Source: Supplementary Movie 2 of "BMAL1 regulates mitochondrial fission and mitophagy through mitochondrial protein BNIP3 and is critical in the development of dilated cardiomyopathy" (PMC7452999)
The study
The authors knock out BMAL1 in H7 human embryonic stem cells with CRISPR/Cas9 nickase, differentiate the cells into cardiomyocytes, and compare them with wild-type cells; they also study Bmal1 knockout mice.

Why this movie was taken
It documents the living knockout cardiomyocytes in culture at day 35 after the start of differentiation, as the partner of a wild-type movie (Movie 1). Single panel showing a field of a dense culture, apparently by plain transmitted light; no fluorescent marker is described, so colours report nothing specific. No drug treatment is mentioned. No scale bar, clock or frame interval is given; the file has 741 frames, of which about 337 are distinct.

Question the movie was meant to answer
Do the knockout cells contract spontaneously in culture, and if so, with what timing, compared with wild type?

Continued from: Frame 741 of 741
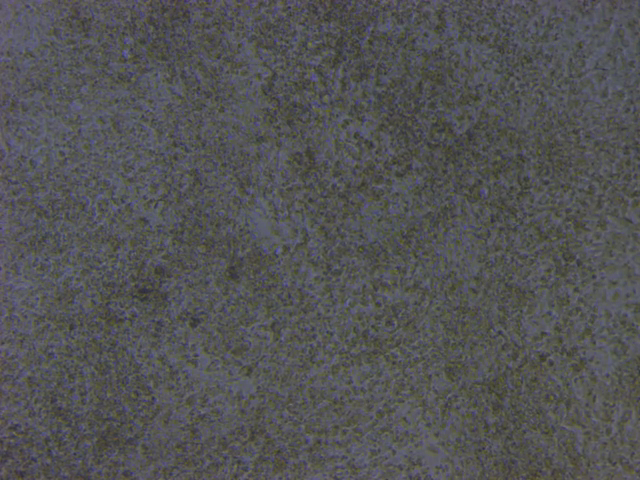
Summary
This dense sheet of reportedly BMAL1-deficient cardiomyocytes beats spontaneously but irregularly. It makes 18 whole-sheet beats between frames 1 and 741. In each, cells on all sides are drawn in toward the thin patch and then recoil, usually within 10–15 frames. The movement is small, under 1% shortening between landmarks, and easily mistaken for texture flicker, but nearly the same inward pattern returns each time while the cells lie still between beats. The likely sequence is an action potential spreading through gap junctions, calcium release, myosin pulling on actin, and relaxation as calcium is cleared; none of these steps is measured.

The beats come in runs, such as frames 209–285 and 531–603, with 22–28 frames between beats. Pauses of about 54–73 frames separate the runs. In several pauses a group of cells beyond the ring-shaped cell beats alone (near frames 67, 129, 305, 331, 634, 662 and 718) without recruiting the main sheet. The margin beyond the largest dark clump usually moves first, so excitation probably often enters from that side.

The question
Yes, the knockout cells contract spontaneously, and their timing is uneven. Gaps between whole-sheet beats run from 18 to 73 frames, average 39, and have a standard deviation about half the mean. At ordinary playback speed, 18 beats in about 25 seconds would be near 44 per minute, but no clock confirms that speed and repeated frames distort single beats.

The wild-type partner movie contracts about every 4 of its frames through all 223 frames, with individual gaps mostly 3–5 frames and no long pauses. Its regularity is clearly greater, though sampling at four frames per beat limits precision. The two rates cannot be compared in real time, because neither movie has a clock and their frame rates may differ. The supplement's legend describes the knockout as reduced and irregular; irregular is visible here, whereas reduced cannot be checked from these files. As an outside guide, beating clusters of human embryonic stem cell-derived cardiomyocytes had a mean rate of 1.30 Hz and an interval variation near 2% (PMC6773847), far steadier than this sheet. One field of each genotype cannot show that BMAL1 loss is the cause.

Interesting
First, the group beyond the ring-shaped cell beats at least seven times without the sheet following, sometimes more than 30 frames after the last full beat. The sheet can beat again after 18 frames, so refractoriness is an unlikely cause. Confidence in the local beats is high; local conduction block as their cause is a guess. In adult mouse heart, deleting Bmal1 in cardiomyocytes lowered Scn5a and Hcn4 transcripts, which serve conduction and pacing (PMC8265216), so such a defect could contribute. Voltage mapping with connexin 43 and troponin T staining would test it.

Second, the margin is pulled outward before most full beats and also in about seven episodes with no full beat, several of them ending a run (near frames 103, 159, 296, 471 and 614). Tissue outside the field may pace the sheet and sometimes fail to enter it. Confidence is moderate, because the source itself is out of view. A wider field would settle this.

Third, beats are full-sized even after short gaps, as at frames 691–693, so timing and spread appear more affected than the contractile machinery. Energy supply might still matter: stem cell-derived cardiomyocytes from two patients with a mitochondrial fission defect made less ATP and beat more slowly than control (PMC12602321), and this paper's supplement reports reduced fission in the knockout. Calcium imaging with ATP measurement, electrical pacing and BMAL1 restoration would separate slow pacing from failed conduction and test causation.

